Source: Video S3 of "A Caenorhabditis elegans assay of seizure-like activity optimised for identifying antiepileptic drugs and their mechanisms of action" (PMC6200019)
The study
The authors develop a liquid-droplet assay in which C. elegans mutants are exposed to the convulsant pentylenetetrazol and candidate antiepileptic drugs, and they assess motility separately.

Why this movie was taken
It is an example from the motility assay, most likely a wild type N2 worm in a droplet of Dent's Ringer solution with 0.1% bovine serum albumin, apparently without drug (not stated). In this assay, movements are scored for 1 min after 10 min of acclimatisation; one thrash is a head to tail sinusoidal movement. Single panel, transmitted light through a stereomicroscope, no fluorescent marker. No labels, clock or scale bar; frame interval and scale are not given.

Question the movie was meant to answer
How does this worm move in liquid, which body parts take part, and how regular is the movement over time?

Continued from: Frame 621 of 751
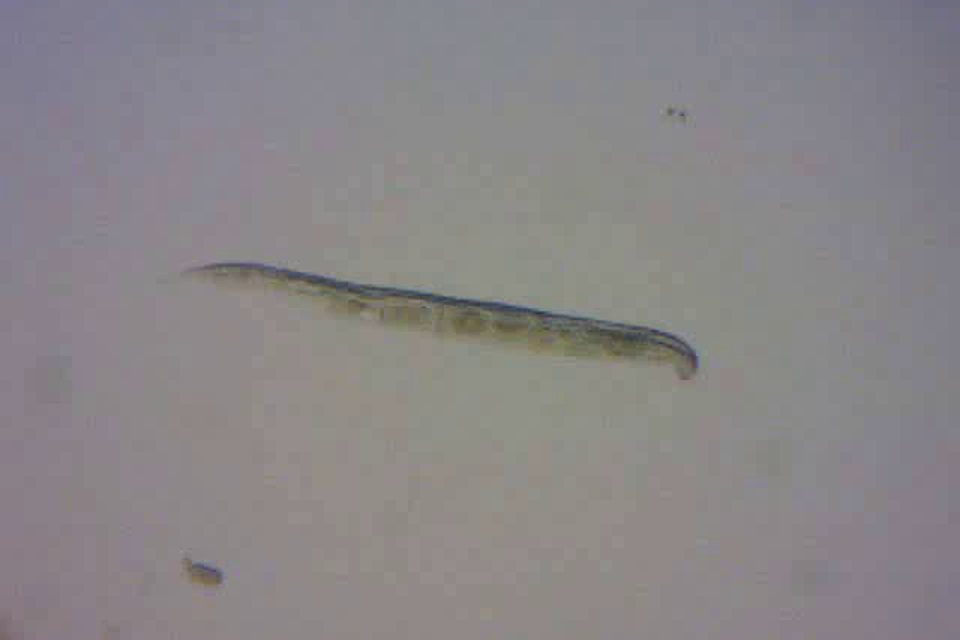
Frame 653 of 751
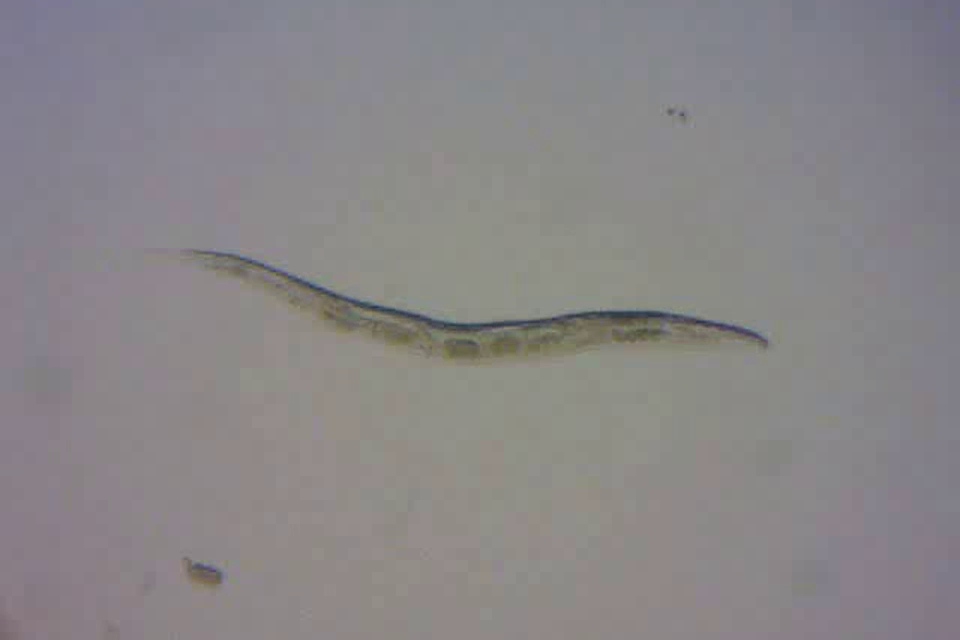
The worm's circuit releases the head hook and rebuilds the midbody C. The hook holds briefly, then opens in steps as its bend shifts from the nose into the anterior trunk, becoming broad and shallow. Only then does the midbody curve the other way, mostly in one quick step, as the tail end lifts. The bend's backward shift again supports passage between neighbouring segments, but the C appears at midbody without first bending the head to its side. Midbody motor neurons may therefore start it locally, since other work places rhythm generators in the ventral nerve cord as well as the head.

The worm also lengthens by over a tenth and its trunk slims. Tilt alone would not readily change width, so the earlier shortening looks more like brief, reversible co-contraction, although focus could contribute. This does not establish weak GABA inhibition. The hold followed by a quick reversal fits a lopsided rhythm; both ends extend, with little net travel.

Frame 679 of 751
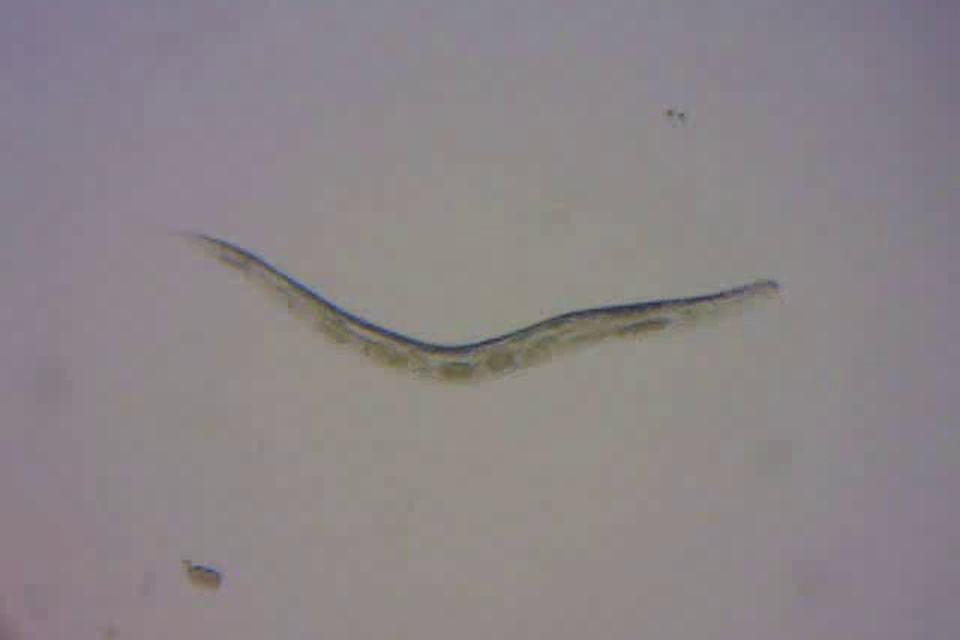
The worm's circuit deepens the midbody C in place, and the head joins only later. The C grows steadily around the same gut patch while the tail end lifts. For the first half of the interval the nose stays tipped to the opposite side; it then swings over to the C's side within a few steps. Muscle on the C's side is therefore probably under sustained cholinergic drive at midbody before the neck muscles switch. This strengthens the case for a locally generated trunk bend, though a bend lingering in the head from the previous half-stroke would look similar.

The opposing anterior bend unloads from its front and concentrates into a kink just behind the dark neck patch. That is a slight backward retreat, but the C itself does not travel, so this stroke is closer to a standing flexion than a wave, and headway stays slight. The worm goes on lengthening by a few per cent and its trunk slims as the C deepens, the opposite of co-contraction, so muscle on the outer side is probably relaxing well. The change is gradual, with no stroke hidden in it.

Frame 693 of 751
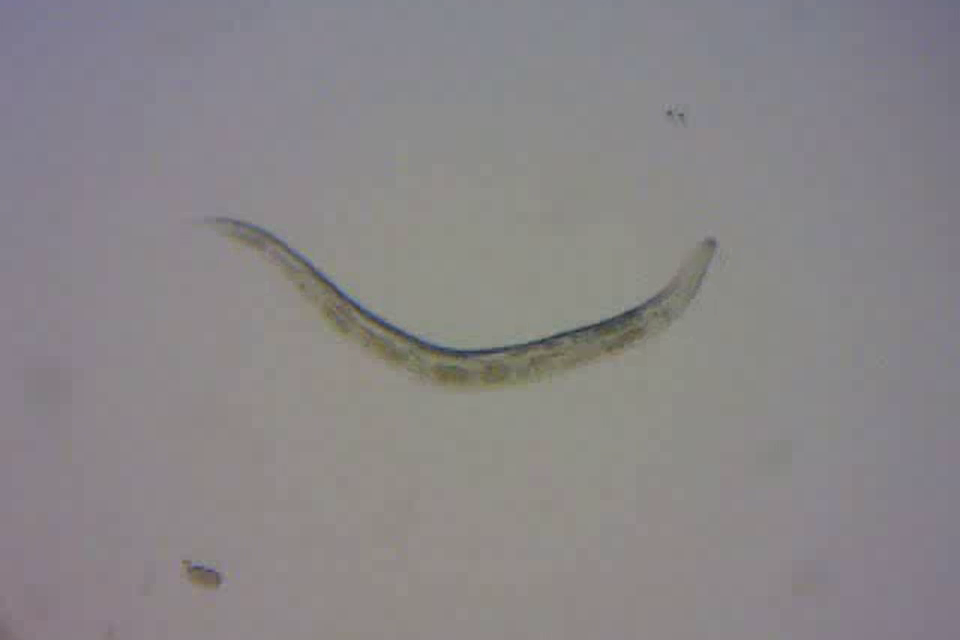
The worm's circuit brings the head and anterior trunk onto the midbody C's side, so most of the body now bends one way. The C first eases by nearly half within a few frames, while the opposing remnant behind the neck flattens in place and the tail end curls to the other side. The nose then lifts, the neck follows, and the head bend sharpens as the C deepens again around the same gut patches.

A flatter stretch separates the neck and midbody bends, as expected if two locally driven regions join rather than one wave sweeping through. Probably cholinergic drive switches sides in the neck muscles, with GABA relaxing their opponents, while stretch feedback may reinforce the C. The early dip means I was too quick to read sustained drive at midbody.

During that dip the worm shortens by about 7% and its trunk thickens slightly, then it lengthens as the C returns. Easing and shortening together again suggest brief co-contraction rather than a simple loss of drive, although this dip is shallower and tilt could contribute. The tail's counter-bend persists, and headway remains slight.

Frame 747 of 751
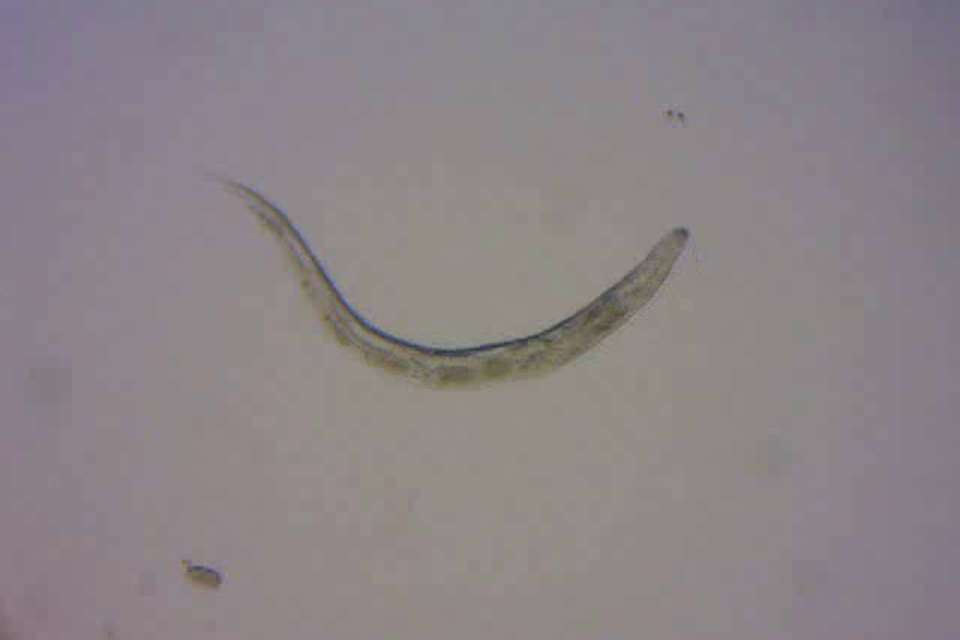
The worm's circuit fuses the neck and midbody bends into one long C, then eases and rebuilds it twice without reversing. The flatter stretch between the two bends fills in as the neck bend spreads back into the anterior trunk, and the C reaches its greatest depth. This tempers my picture of two purely local bends: coupling, perhaps through stretch feedback, probably recruits the muscle between them.

The nose and neck then drop quickly while the C loses about a quarter of its depth; it soon returns almost fully, eases again by about a third with the head nearly straight, and builds once more, now strongest from midbody into the posterior trunk. The worm also ends shorter than at the first deep C. Cholinergic drive on the C's side is therefore probably reduced or briefly opposed, without enough opposite drive to complete a reversal. The tail keeps its counter-bend.

Across the movie the head has reversed side seven times but the midbody only twice, while the body has repeatedly shortened and lengthened with little net headway. The stroke recurs but is lopsided and uneven, far slower than the 18-frame thrash in another clip of this paper. Whether the worm is wild type, mutant or drug-exposed remains unsettled.

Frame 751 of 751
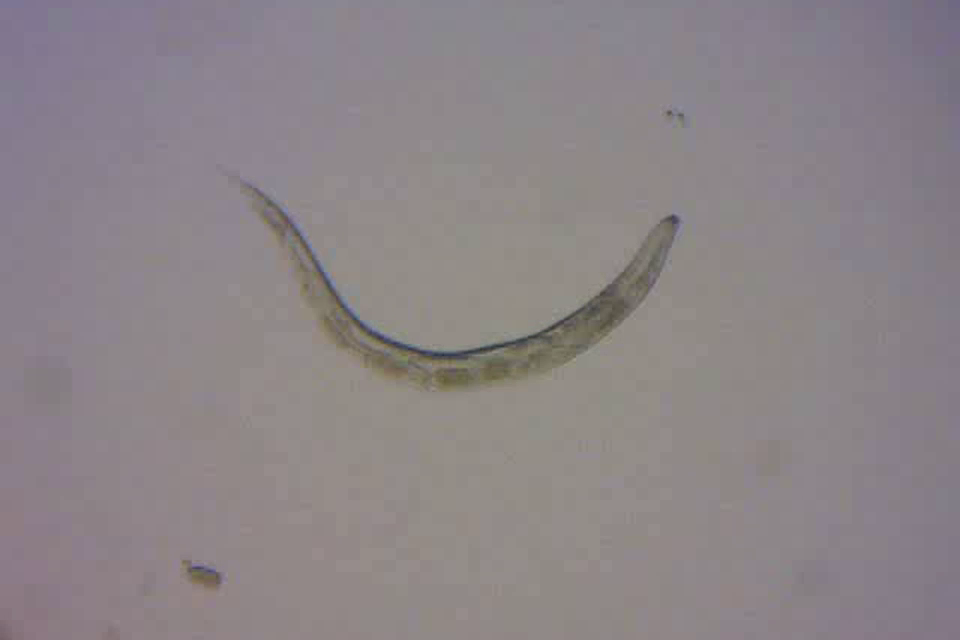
The worm's circuit deepens the C slightly along the head and trunk together: the head gains a little curvature and so does the midbody, around the same gut patches. Muscle on the C's side is probably gaining cholinergic drive in both regions as GABA relaxes its opponents. The tail's counter-bend eases a little, so the two ends draw closer.

The head was nearly straight during the last easing, when the trunk already held much of its C. This gives modest support to a trunk bend sustained partly on its own, but head and trunk now strengthen together, so the head may equally be helping to build it.

The change is small and smooth, with no reversal and hardly any change in body length, so the movie ends in mid-stroke. It cannot show whether a full opposite thrash follows, and the lopsided, uneven rhythm remains the best reading.

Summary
The worm bends when cholinergic motor neurons contract body-wall muscle on one side while GABA neurons relax the other; stretch feedback and neighbour coupling can carry the bend backward. This is known from other work, as no nerve or muscle activity is imaged here. The worm begins nearly extended (frame 1), then forms a shallow trunk C by frame 65. After a false start the head reverses near 129 while the trunk only straightens. The worm takes up an S by 203 and holds it without reversal until about 343. The neck bend then spreads into the trunk (349–407), but the whole body abruptly shortens (407–421) and the wave collapses; the C rebuilds by 491. From 521 to 621 the C and an opposite head bend alternate slowly, the worm lengthening with each strong C and shortening as it flattens. A tight head hook at 621 opens into a new midbody C by 653. Head and neck later join it, and the movie ends in a deep C (751) that has eased and rebuilt twice. Net headway is slight: the body's centre stays within about a tenth of a body length.

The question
The movie answers this largely. The worm moves by repeated lateral bending plus repeated whole-body shortening, with little forward progress. The head changes side seven times (near 35, 129, 197, 425, 451, 515, 673); the midbody only twice (near 203 and 367), otherwise cycling between a C and near-straight. The tail end takes part, often with a counter-bend. Backward passage is clearest at 349–407, whereas the midbody C grows in place at 653–679. Timing is uneven: a held S of about 140 frames, aborted reversals, then strong Cs about 60 frames or more apart. The postures change continuously, so no faster thrash is hidden. Another clip of the paper shows a worm thrashing about every 18 frames; if the frame rates match, this worm is not swimming as expected of an undrugged wild type. Rate in seconds, strain and drug remain unknown.

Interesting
1. The midbody bends lopsidedly, favouring the C's side, while the head alone reverses often. Head-bobbing is what convulsion assays with pentylenetetrazol count (PMC11296113), so a drug or mutant is possible; the worm's roll may also bias the view. I am fairly sure of the asymmetry, not its cause. Curvature maps of wild-type and mutant worms with and without the drug, with the vulva side identified and calcium imaging of dorsal and ventral muscle, would test this.

2. The midbody C can deepen before the head joins (653–679). The trunk may have its own rhythm generator, as shown for midbody cholinergic motor neurons (PMC5780042), or may retain an earlier head-started bend. My confidence is low to moderate. Optogenetic silencing of head or midbody motor neurons would separate these.

3. The worm shortens about nine times, often as the trunk straightens. In the largest bout (407–421) the outline loses close to a fifth of its length, the gut patches draw together by about an eighth and the trunk thickens by about a tenth, with the ends still sharp. Co-contraction of opposing muscles fits best, as in worms lacking GABA transmission (PMC7986531) or with excessive cholinergic drive (PMC2787625); tilt may add to some bouts. My confidence is moderate. Length and width measured in wild-type and *unc-49* worms confined to one focal plane, with muscle calcium imaging, would test it.

